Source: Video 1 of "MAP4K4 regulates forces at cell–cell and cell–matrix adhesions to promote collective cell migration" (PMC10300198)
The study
The authors use A431 human epidermoid carcinoma cells, which grow as small clusters that migrate together, to ask what the kinase MAP4K4 does in collective cell migration. They compare control cells with cells in which MAP4K4 is knocked out, blocked by a drug or overexpressed.

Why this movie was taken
It follows focal adhesions, the protein complexes that link the cell's cytoskeleton to the extracellular matrix, in living cells. Cells stably express paxillin-eGFP (grayscale), a focal adhesion component. Left panel, labelled DMSO: solvent control. Right panel, labelled GNE-495: cells treated with 1.0 µM GNE-495, a specific MAP4K4 kinase inhibitor. The general drug protocol is 24 h of treatment; the length used for this movie is not stated separately. Confocal time-lapse with a 63x oil objective, one image every 30 s; no clock is printed. The file has 45 frames. Scale bar 10 µm in each panel. The two panels show different cells.

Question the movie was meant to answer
How do paxillin-eGFP-marked focal adhesions behave over time in control cells and in cells treated with the MAP4K4 inhibitor, and does their behaviour differ?

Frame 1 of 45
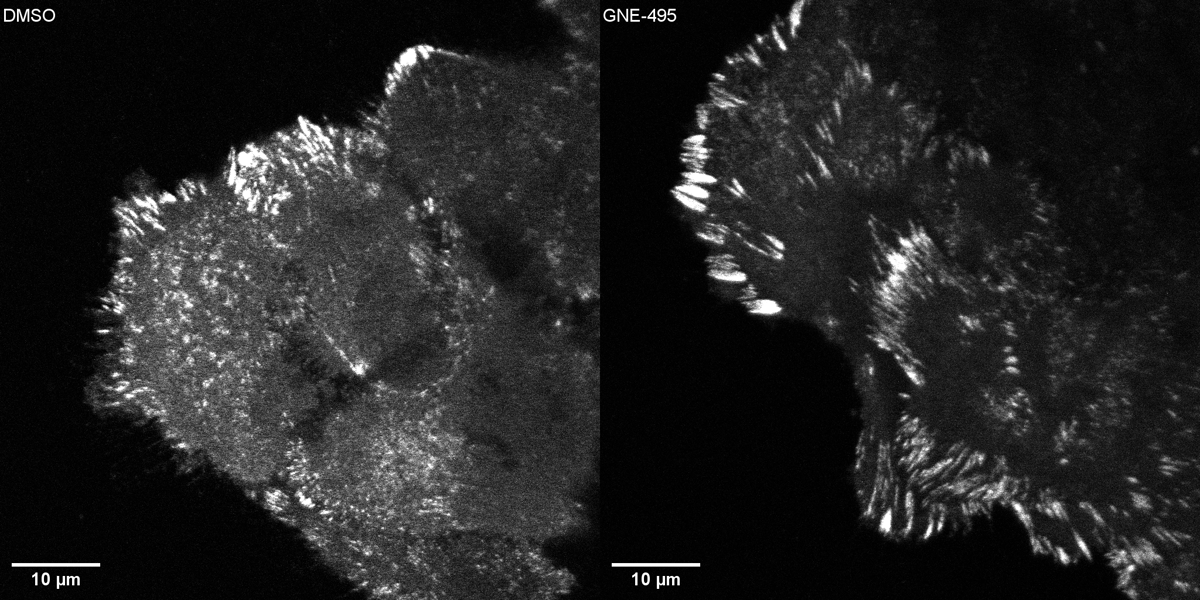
These A431 cells grip the matrix through integrins, whose cytoplasmic tails gather talin, vinculin and paxillin and couple to actin. At an advancing edge, small nascent adhesions form; those loaded by actomyosin pulling grow and elongate, and they must later be dismantled, by microtubule-guided integrin endocytosis among other routes, for the cell to move on. Work in other cells places MAP4K4 on the disassembly side, so blocking its kinase activity might leave adhesions longer-lived and larger. Paxillin-eGFP marks where adhesion complexes are assembled, against a diffuse pool of unbound protein.

At the start, control cells hold short, densely packed adhesions at the free edge of the cluster, plus many small paxillin puncta under the cell body. Fine spikes outside the edge are probably retraction fibres or filopodia, some still holding paxillin. The GNE-495-treated cells instead carry thick, well-separated plaques along the convex free edge, and long, aligned streaks in the lower cell and further inside the cluster, an arrangement that suggests mature adhesions on oriented, contractile actin bundles. Treatment evidently preceded filming, so this difference is already established, but these are different cells and one image cannot separate slower disassembly from stronger tension or faster growth; following individual adhesions can.

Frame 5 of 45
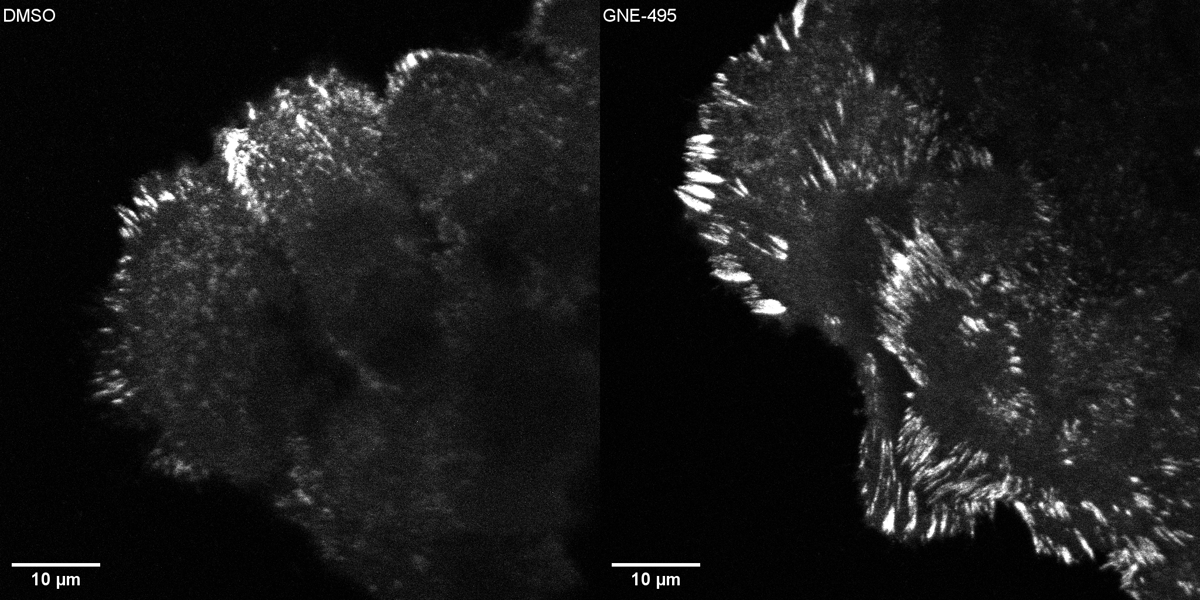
Over these two minutes, the control cluster remodels its adhesions as its edge moves, while the inhibited cells mostly hold theirs in place. One control cell pushes its upper lobe outward by roughly 4-5 µm, in steps across the interval. Paxillin now marks small adhesions near the new front, with short streaks left behind it, as expected if actin polymerization drives the membrane forward and fresh integrin contacts form beneath it. At that cell's border with its neighbour, paxillin gathers into a compact, bright cluster.

The abrupt loss of paxillin signal across the control cell bodies in the last 30 s is probably a focus shift, since it affects puncta and diffuse protein together; it should not be read as mass disassembly.

In GNE-495, the large edge plaques remain recognizable one by one, with little edge advance. This fits slow turnover, but two minutes is short, and a stationary edge alone could also favour stable adhesions.

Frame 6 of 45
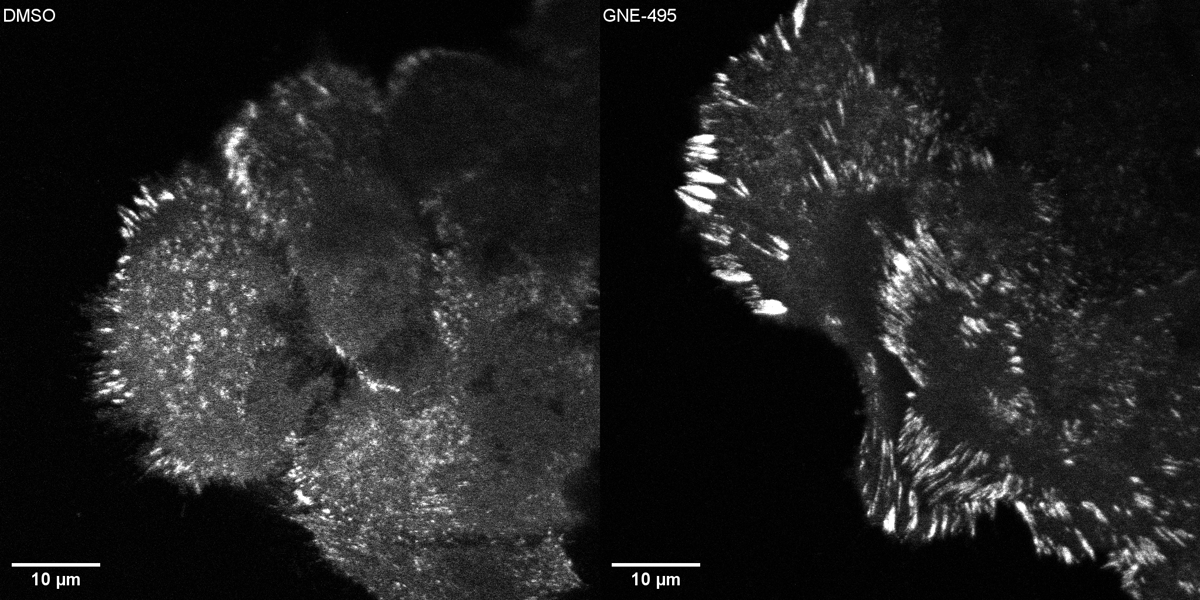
The control cells show little real remodelling in these 30 s. Paxillin puncta and the diffuse pool reappear together beneath the left and lower cells, which supports the focus-shift reading of the earlier loss: dozens of adhesions would not plausibly disassemble and rebuild so synchronously. The upper lobe now dims and blurs as the lower cells sharpen, so the focal plane probably favours a different part of the cluster, and its weaker front adhesions cannot be counted as turnover.

With the basal side visible again, the control cells hold many small, scattered paxillin-containing contacts, with short adhesions at the free edge and a narrow paxillin line along an internal cell border. That line was already faintly present and probably marks matrix adhesions at one cell's margin.

In GNE-495, the same edge plaques and inner streaks keep their positions and shapes. This extends the evidence for persistence under MAP4K4 inhibition, but 30 s adds little about disassembly rate.

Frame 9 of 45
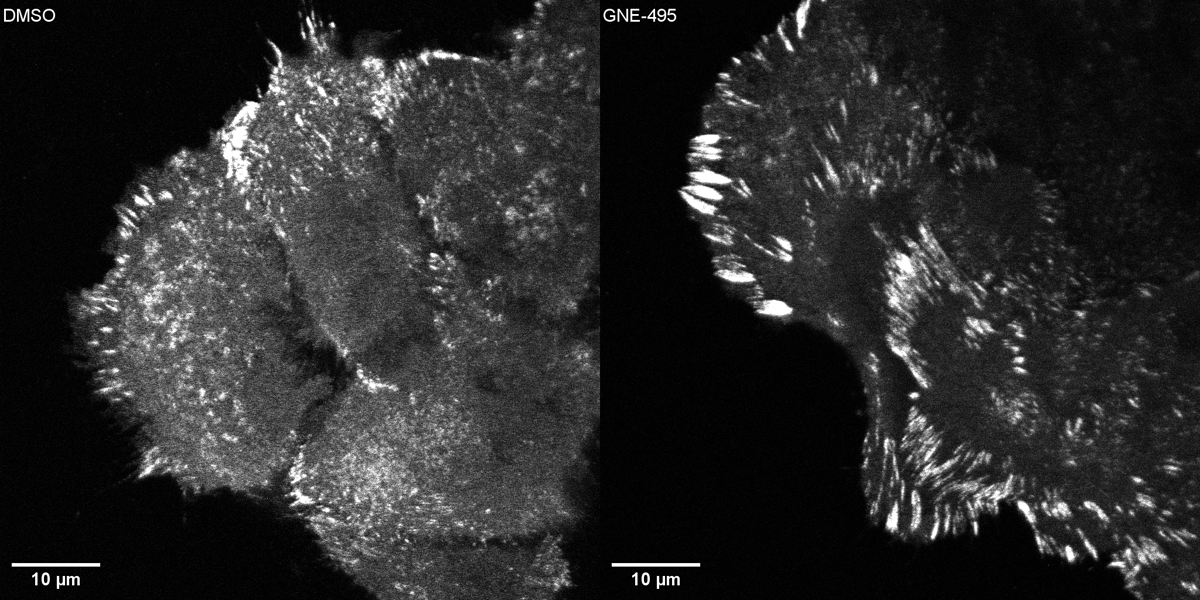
The control cells are still extending their margins and placing new matrix contacts. The left cell pushes part of its free edge out by roughly 2 µm, and short paxillin adhesions now lie farther forward, consistent with actin-driven protrusion followed by adhesion assembly. The upper lobe also keeps advancing: its front beside the right-hand neighbour gains up to 3-4 µm, and the notch between the two cells narrows as paxillin puncta gather along it, probably new contacts under the spreading margins. Spikes carrying paxillin also become prominent at the lobe's tip; they reach beyond its earlier visible edge, so some are more likely outgrowing filopodia than retraction fibres.

Much of the lobe's abrupt brightening is regained focus, but its edge displacement is real. Its bright border cluster persists, so control adhesions are not uniformly short-lived.

Under GNE-495, the edge plaques remain individually traceable, with almost no edge movement. Persistence now spans four minutes, but slow disassembly and the lack of advance still cannot be separated as cause and consequence.

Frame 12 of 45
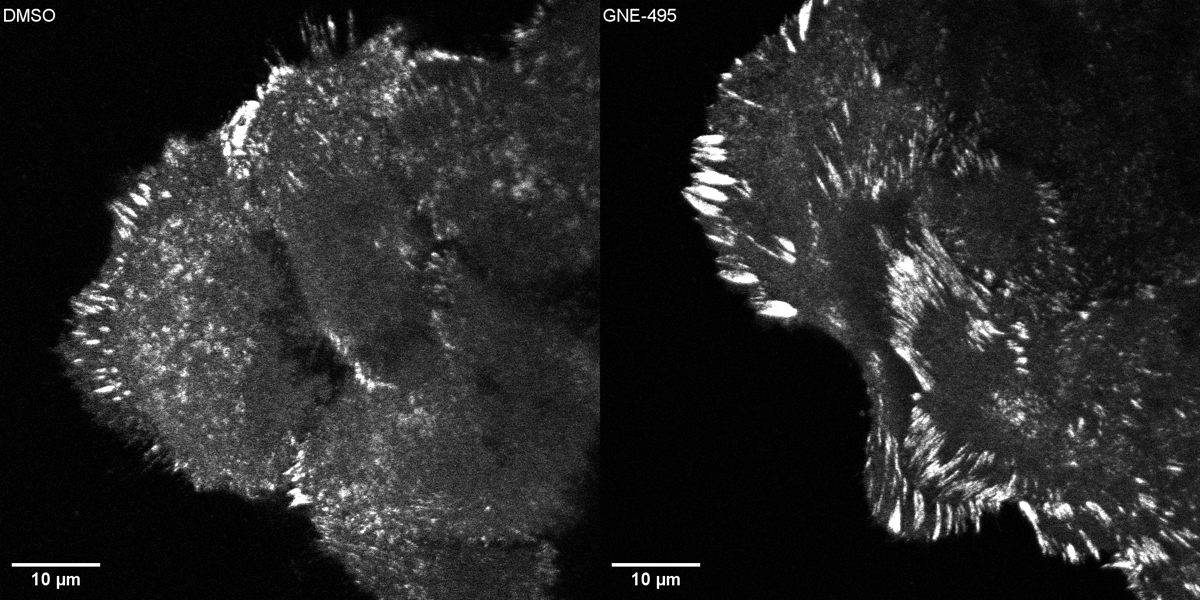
Control cells keep spreading, and some of their edge adhesions now strengthen as the membrane moves past them. The left cell advances its outer and lower-left margin by about 1-2 µm, leaving a thin, paxillin-poor rim ahead of the adhesion row. Several adhesions behind that rim become longer and more distinct over these 90 s, probably because they are coupling to contractile actin and recruiting more paxillin. The spiky contacts at this cell's lower corner fade as the margin smooths, suggesting local disassembly, though focus also drifts.

The upper lobe broadens toward its right neighbour, filling between some paxillin-bearing spikes. At its opposite, inner tip, paxillin builds up stepwise along the margin while nearby cell bodies dim, so focus recovery alone does not easily explain the gain.

Under GNE-495, the edge plaques and aligned streaks remain recognizable after 5.5 min, with little protrusion. Inhibited cells therefore maintain an established adhesion pattern while controls assemble, enlarge and probably lose contacts, but no lifetimes have been measured.

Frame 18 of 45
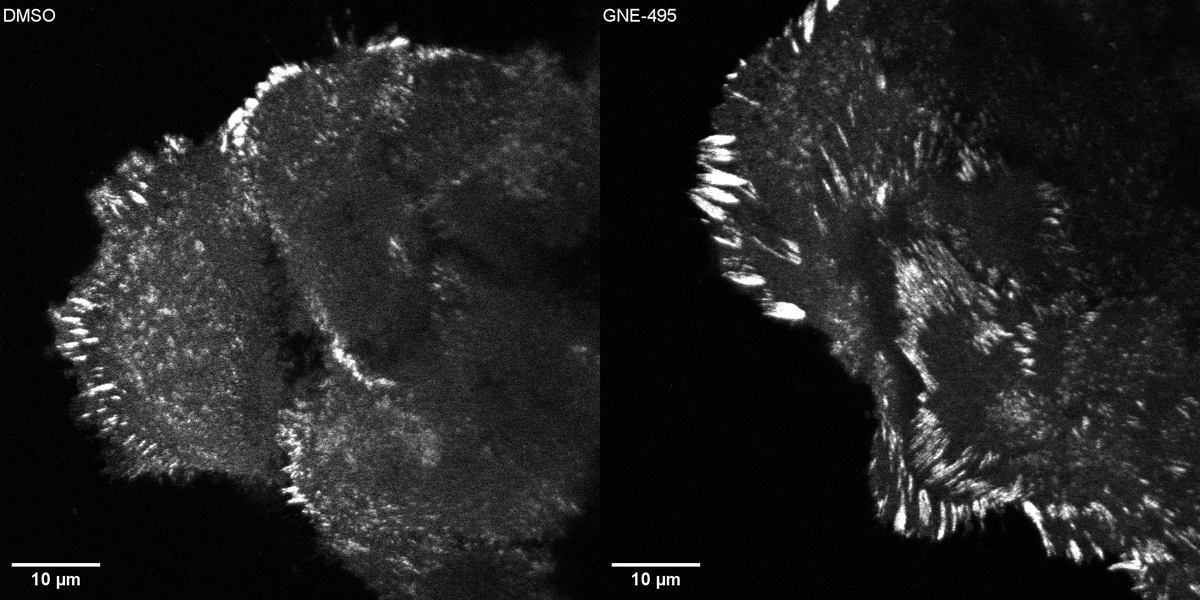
The control cells now convert recently advanced margins into anchored ones. The left cell's lower corner advances a further 2-4 µm, and along it, where spiky contacts had faded behind a thin rim, paxillin builds over three minutes into a nearly continuous row of short radial adhesions, probably nascent contacts maturing under actomyosin pull. On its upper margin, bright adhesions splay and partly weaken while smaller ones appear ahead as the edge advances, suggesting replacement. The lower cell extends its adhesion row several micrometres along its border with the left cell, probably as its own margin spreads there. Meanwhile, the upper lobe loses most of its spikes, and paxillin forms an arc of edge adhesions continuing from the persistent border cluster.

Under GNE-495, the big edge plaques remain individually traceable at 8.5 min, and most of their small common shift is stage drift, because interior contacts and specks on the substrate share it. The concave edge between the plaques and the tail-like lower extension, however, begins to advance, gaining roughly 2 µm mainly in the last 1.5 min, with small paxillin puncta beneath it. Inhibited cells can therefore still protrude locally, while the plaque-bearing edge stays put. Some inner streaks thin and dim, though focus could contribute.

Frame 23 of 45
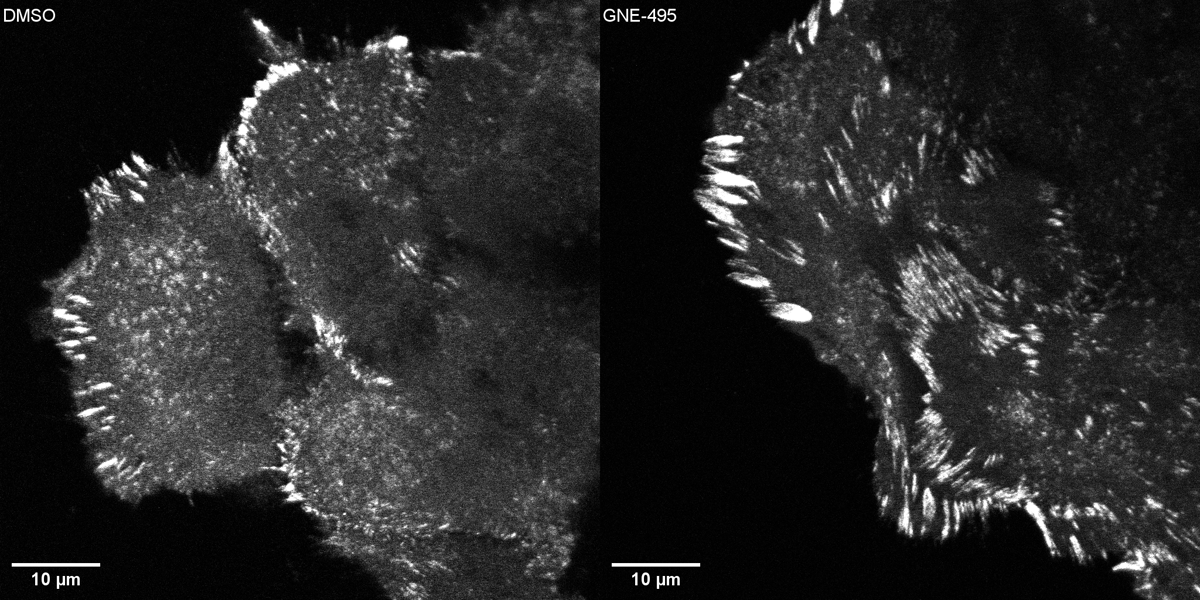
The control cells refine some recently built contacts and keep moving parts of their edge. In the left cell, the crowded lower row thins to fewer, longer, well-separated adhesions. Its lower corner gains another 1-2 µm, while the flank between anchored points flattens or draws in, probably because actomyosin pull reinforces loaded sites while unloaded neighbours dissolve. On its upper margin, inner adhesions fade over successive frames as those nearer the edge strengthen, supporting the replacement suggested earlier. Close to the upper lobe, this margin retracts by roughly 2-3 µm and loses its small contacts.

The upper lobe's bright border cluster slims into a finer arc, so even this long-held group is being remodelled. Paxillin puncta multiply along the lobe's inner border, a short streak appears in the gap facing the left cell, and a paxillin-bearing spike projects from the outer edge, probably a filopodium.

With GNE-495, the same large edge plaques persist at 11 min, and the convex edge beside them does not advance. The concave stretch below them fills by a further 1-1.5 µm until it is nearly straight; small puncta accompany it, but no large plaques form there. The contrast is therefore slow replacement of the plaques, not absence of protrusion, and reduced disassembly still cannot be separated from altered tension.

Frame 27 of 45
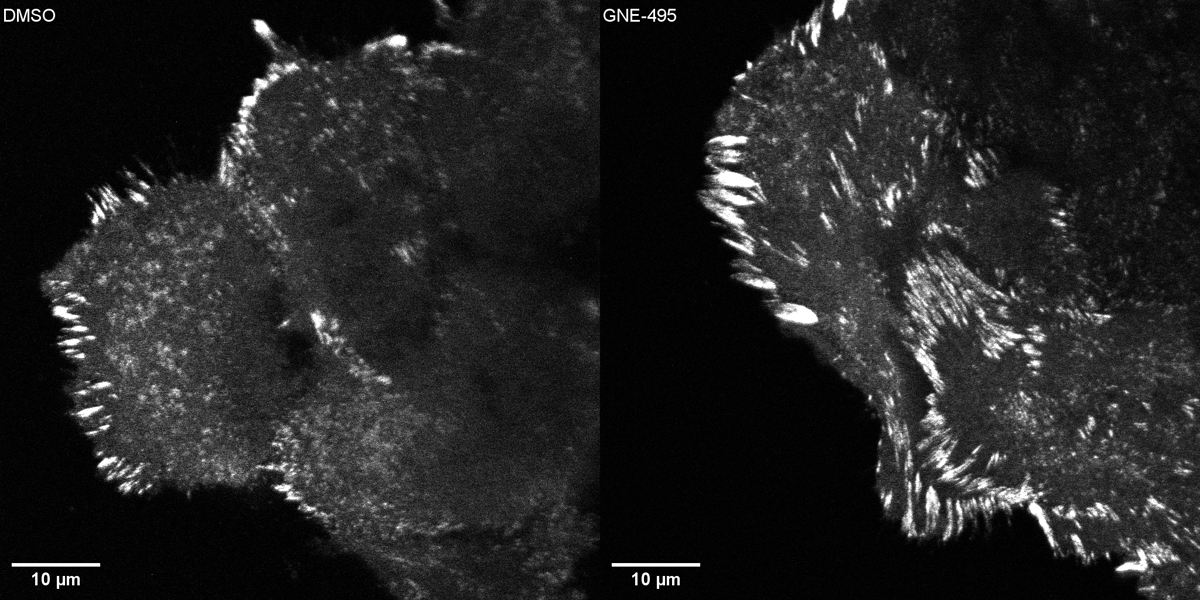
The control cells enter another small cycle of protrusion and anchoring. The left cell fills out the drawn-in flank between its upper and outer adhesion groups by about 1 µm, and short paxillin adhesions reappear between the established ones and crowd its lower corner again. The thinning described earlier was therefore not a final pruning; the same margin probably alternates between actin-driven extension and contractile consolidation. At the gap between the left cell and the upper lobe, the small paxillin streak that was already there brightens and lengthens within half a minute and then persists, probably a matrix contact strengthening in a small protrusion. The lobe's edge arc and spike also persist; the final dimming of its interior affects puncta and diffuse protein together, so it probably reflects focus.

With GNE-495, the same large plaques remain at 13 min, and the edge, including the stretch that had just filled in, holds its place. A row of small inner streaks becomes more distinct, however, hinting that MAP4K4 inhibition leaves some adhesion assembly possible while edge contacts turn over little.

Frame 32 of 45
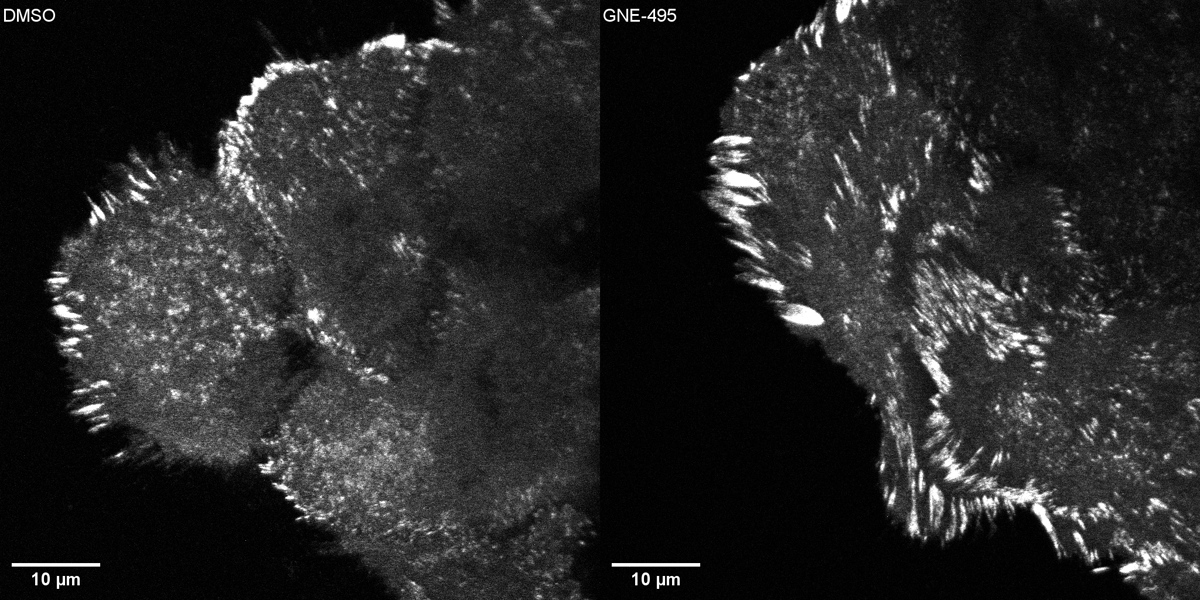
The left control cell now withdraws part of the margin it had just rebuilt while pushing out elsewhere. Over about 2.5 min its lower margin draws in by roughly 2-3 µm and its lower corner by more as it rounds up, and the crowded adhesions there lose paxillin, leaving faint fibres outside, probably retraction fibres. Loss of these contacts probably lets actomyosin pull the edge inward; adhesions higher on the outer flank stay bright, so release is local. On its upper margin, beside the lobe, a thin, paxillin-poor rim extends about 3 µm past the long adhesions in the last 1.5 min, and a new contact begins to gather paxillin within it, consistent with actin-driven protrusion. On its inner side, the short streak in the gap gives way to a thin paxillin arc, suggesting local spreading there.

The lobe keeps its edge arc and gains paxillin along the border with the left cell, though returning focus contributes. Its thick outer spike shrinks to a faint thread, so that filopodium-like contact was transient.

With GNE-495, the same edge plaques persist at 15.5 min, shifting slightly at most, while inner streaks rearrange modestly. No comparable local release appears, which fits slow disassembly but could also reflect altered contractility.

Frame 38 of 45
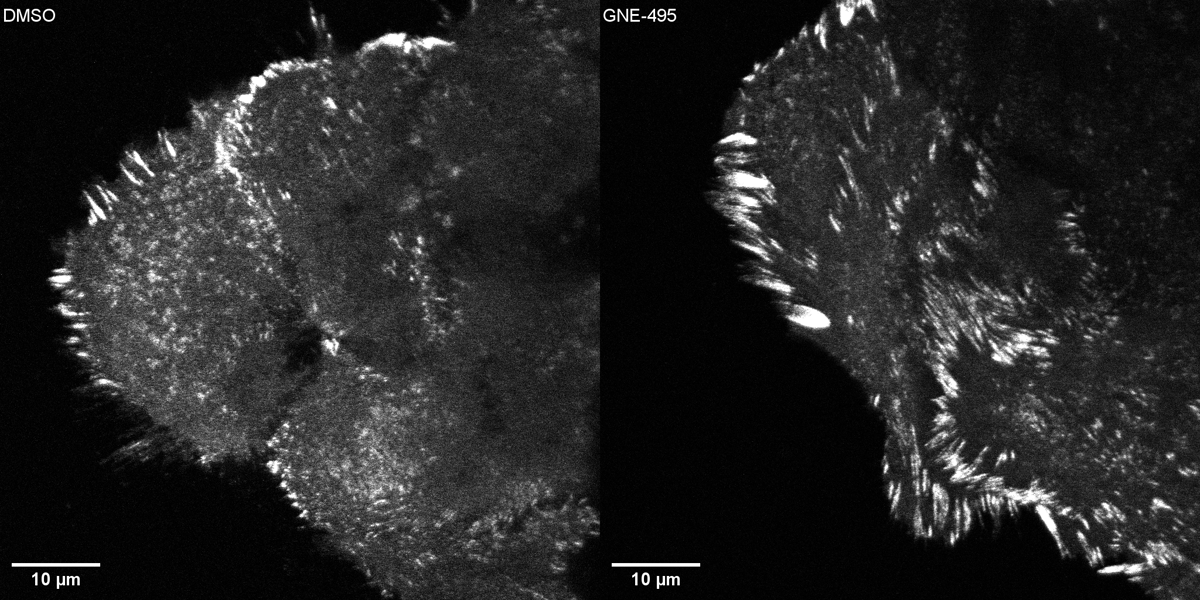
The left control cell now shifts its grip, releasing its lower outer flank while spreading toward the upper lobe. The outer-flank adhesions that stayed bright through the last withdrawal lose paxillin over about three minutes, and the margin draws in by roughly 2-4 µm, leaving fine probable retraction fibres; a contact at the lower corner brightens and fades within this interval. Release thus travels along the flank, probably as weakened anchors pass load to their neighbours. On the upper side, several long adhesions hold while thin, paxillin-speckled membrane closes the notch beside the lobe within about two minutes and then bulges outward, so lifetimes differ within one cell. The lobe's border adhesions first broaden into a patch as the notch closes, then condense toward a narrow line, and a paxillin-bearing spike reappears on its outer edge.

Under GNE-495, the large edge plaques remain traceable at 18.5 min with little edge movement. The inner fan of streaks does reorganize and partly dims, so inhibited cells still remodel some adhesions, though focus may contribute; the strongest persistence is at the free edge.

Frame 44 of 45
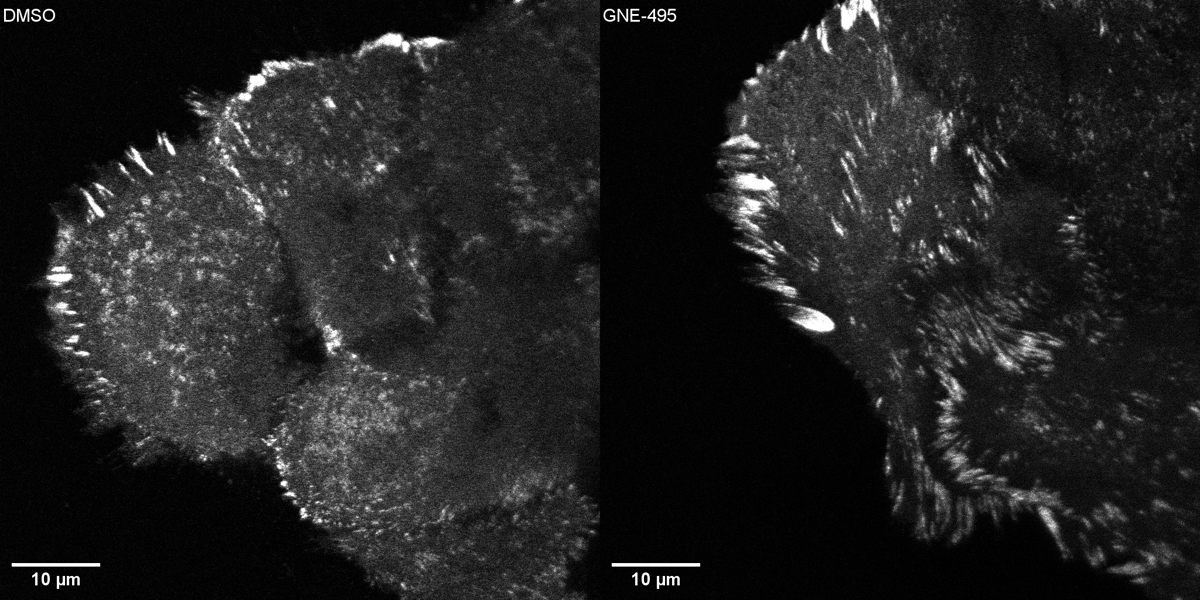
The left control cell re-extends where it had let go, so local release is again followed by protrusion and re-anchoring. Over three minutes, its lower outer flank fills out by about 2-3 µm and gains short paxillin adhesions as the trailing fibres shrink. Its upper outer corner pushes past established adhesions by up to 3 µm, mainly in the last 1.5 min, while several of those contacts hold, probably giving new actin-driven membrane a stable base. In the closed notch beside the lobe, the small bulge grows into a narrow protrusion and ends up spiky with paxillin as the adjoining border adhesions weaken; contacts may be shifting forward there. The lobe's outer spike disappears again.

Under GNE-495, the large edge plaques remain traceable at 21.5 min with little protrusion. The inner fan and curved adhesion row largely keep their form; their dimming in the last 30 s also affects diffuse paxillin, so it probably reflects focus, not disassembly. Contact renewal thus remains much more evident in controls, though altered tension could contribute to the difference.

